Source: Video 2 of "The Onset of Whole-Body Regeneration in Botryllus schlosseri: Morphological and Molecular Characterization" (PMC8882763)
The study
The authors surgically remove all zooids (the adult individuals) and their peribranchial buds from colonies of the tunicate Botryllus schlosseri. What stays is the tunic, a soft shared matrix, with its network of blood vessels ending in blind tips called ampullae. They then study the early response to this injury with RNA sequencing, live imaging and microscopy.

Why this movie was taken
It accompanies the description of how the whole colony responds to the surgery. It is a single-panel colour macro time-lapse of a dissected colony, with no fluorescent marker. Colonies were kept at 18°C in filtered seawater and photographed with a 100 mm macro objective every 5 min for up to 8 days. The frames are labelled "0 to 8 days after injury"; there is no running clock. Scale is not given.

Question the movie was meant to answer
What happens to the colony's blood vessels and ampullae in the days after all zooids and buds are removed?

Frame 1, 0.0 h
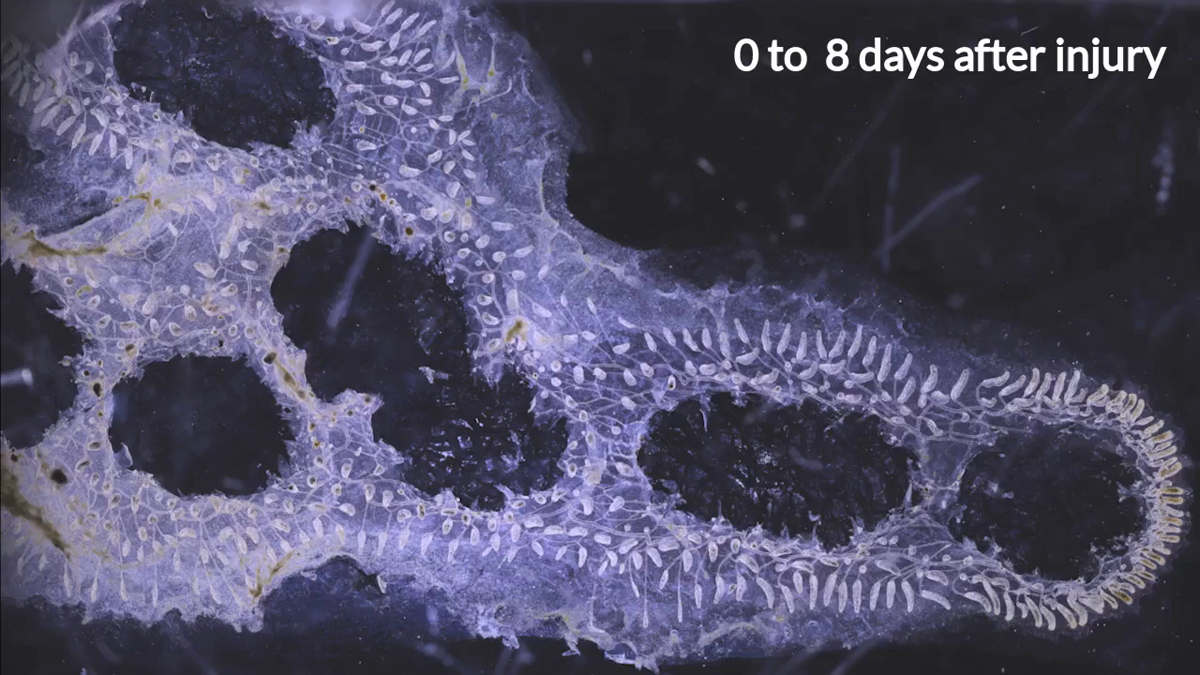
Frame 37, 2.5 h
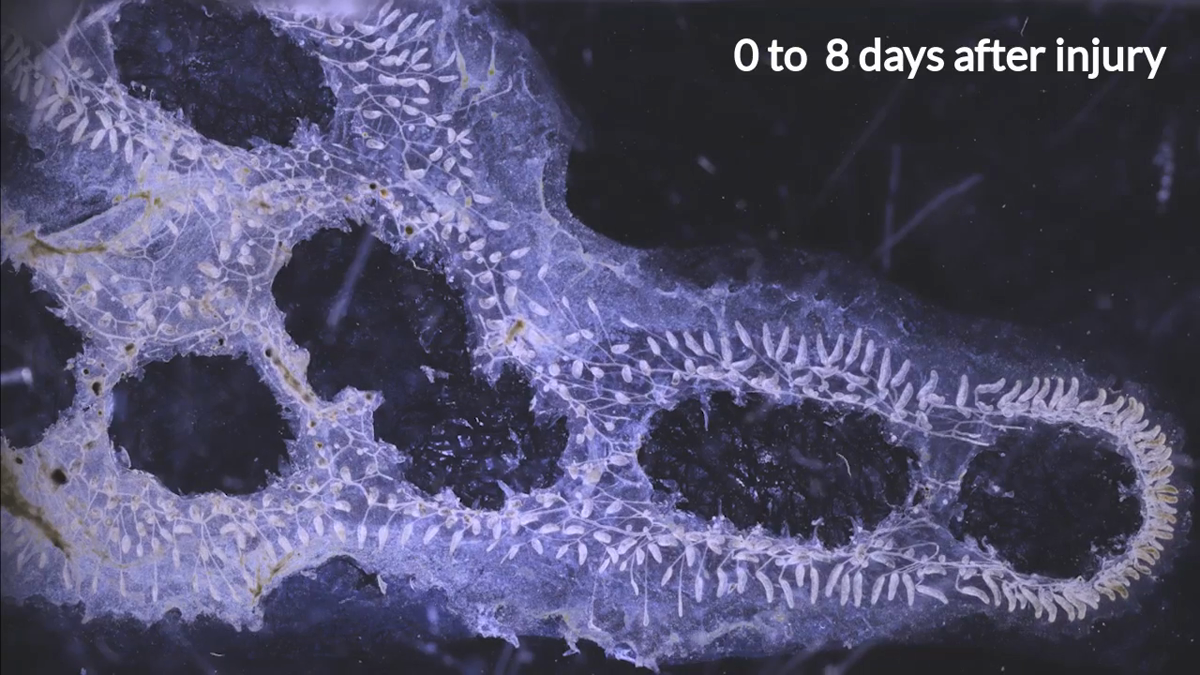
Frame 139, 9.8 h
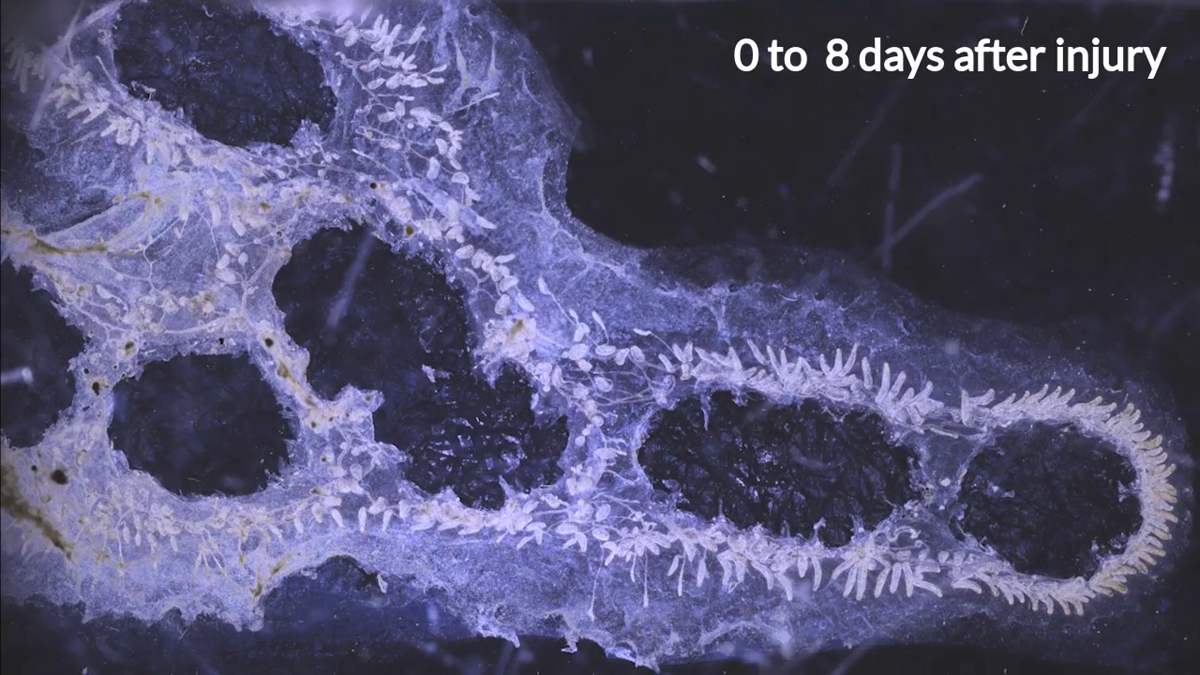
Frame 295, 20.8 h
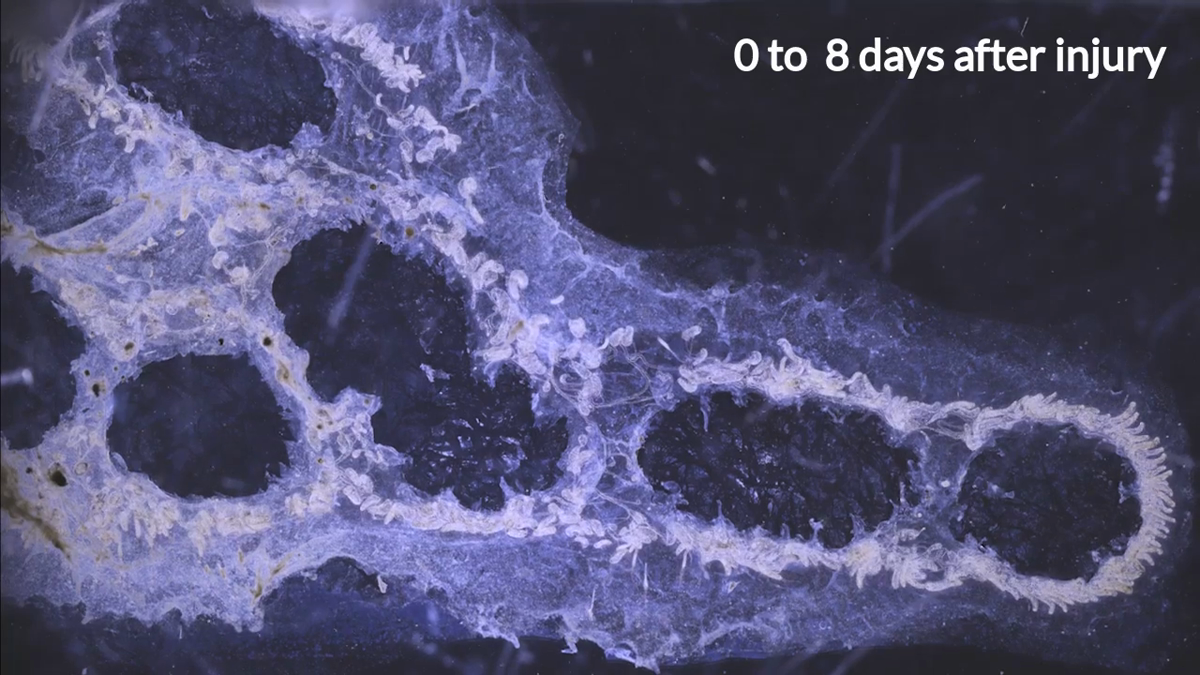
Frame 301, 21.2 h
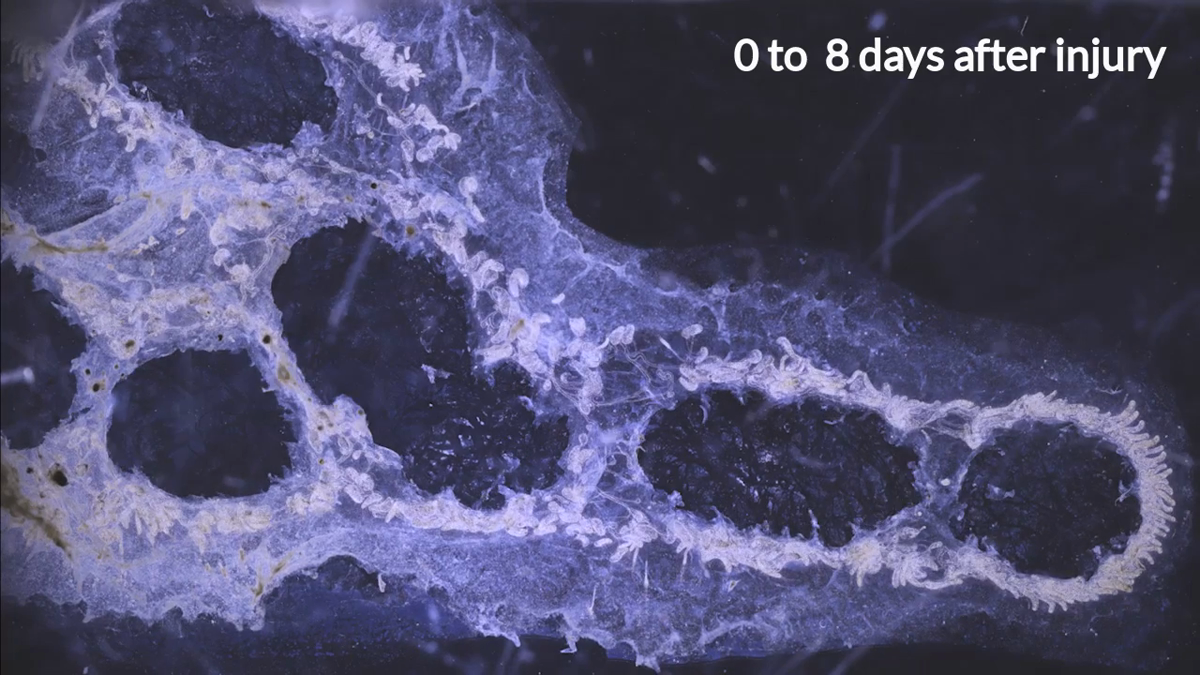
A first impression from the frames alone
A growing body may be seeded by a tissue scrap on the cut edge that the retracting vessels gather around. Seen: a pale scrap lies at this gap corner at 0 h, ampullae crowd over it, a compact body is uncovered as the cord loosens (about 47-59 h), and it becomes a lobed, pigmented mass by 144 h. Earlier notes report that companion enlargements follow the same site. Inference: residual zooid or bud tissue, instead of or together with vessel-derived cells, may be the source, and vascular retraction would then supply it with blood. This matters because whole-body regeneration here is normally credited to the vasculature.

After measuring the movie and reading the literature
Regrowing body starts from a leftover tissue scrap
At one corner of a sea-squirt colony whose individuals had all been cut out, a tiny leftover scrap moved into the retracting blood vessels and a new body probably grew from it, as the authors themselves circled and reported.

Two limits come first. The scrap is hidden inside packed vessels from about 16 to 42 h, and nothing in these films labels its cells. The claim is therefore about one scrap and one body, joined by position.

At 0 h a pale scrap lies in the tunic margin at the gap corner. It creeps for about 9 h, crosses to the vessels between about 10 and 14 h, and has merged with them by about 15 h, about 16 px in all. A neighbouring granule is fixed during the fast part, so the tunic did not carry it then; the slow part has no such reference. The vessel edge hardly moves in that interval, so the scrap goes to the vessels as well as the vessels crowding inward. A yellowish body is visible in the same cord segment at about 42 h and its yellow area reaches 317 px at 142 h, then stays flat.

Movie S3 is a close-up of exactly this place. The authors' circle starts on this scrap and ends on this lobed body, although the object is unclear inside the cord there too. In this colony they circle four scraps; three grow clearly, the S5 one does not convincingly. S7 and S8, apparently other preparations, show leftovers meeting vessels but stop before growth.

Some results count against a wider claim. Colour flags 13 sites, several just pigment-filled vessels. One further mass, at (409,514), enlarges without a circle in the opened movies and without a scrap I could trace. The paper also reports 12 cases of vessel-labelled cells bridging to the vesicle and leaves multiple sources open. I therefore hold the reading at about 85% for this site and do not extend it to every body.

The inference is the source paper's headline: its abstract, Results, Fig. 2 and Fig. 8 say regeneration starts from extravascular leftovers that move into the vasculature, with unlabelled vesicles in 40 onsets as support. PMC8675491 had earlier reported the same migration of missed tissue, and no zooid in 128 complete removals, the refuting test the first reader proposed. The premise that regeneration here is credited to the vasculature is the older view these papers dispute. The observation is real, the explanation probably right, and already in print for this very scrap.

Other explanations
1. Circulating blood cells form the body and the scrap is incidental: about 7%. For: the 16-42 h gap, the untraced mass at (409,514), and one S5 scrap without clear growth. Against: the scrap enters the same cord segment; 0 of 128 after complete removal; no division burst in blood cells apart from a slight rise at 72 h. 
2. Mixed scrap and vessel or blood contribution: about 6%. For: BSA-positive cells bridge vessel and vesicle in 12 cases, and the authors do not exclude multiple sources. Not testable here. 
3. Only a pigment-cell clump: about 2% at this site. For: 13 sites flagged by colour include plain pigment-filled vessels, and the yellow area plateaus after 142 h. Against: lobes, outline and radiating vessels. 
4. Drift or tunic contraction mimics migration: below 1% for the fast phase; not excluded for the slow first 9 h.

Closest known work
PMC8882763 (source; text opened through the Discussion): same scrap, same body, same conclusion. 
PMC8675491 (opened at passages), nearest independent paper: in B. schlosseri, missed bud tissue migrates through the tunic, re-attaches to vessels and becomes the zooid; 0 of 128 zooids after full removal. It names mostly secondary buds rather than zooid residues and adds competition between buds. It already did the refuting test the first reader asked for. 
Left as new: only a numerical track of one scrap against a fixed granule.

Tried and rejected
SIFT was unavailable; template matching was used. S3 frame 1 against main frame 1 matched weakly (0.40) because S3 begins later, about main frame 41. Granule readings before frame 171 were dropped because they jumped to the scrap. Yellow area below about 100 h is too uneven for a growth rate. Colour alone was rejected as a detector of bodies: 13 flagged sites, several of them vessels. Literature searches gave nothing that overturns the reading.

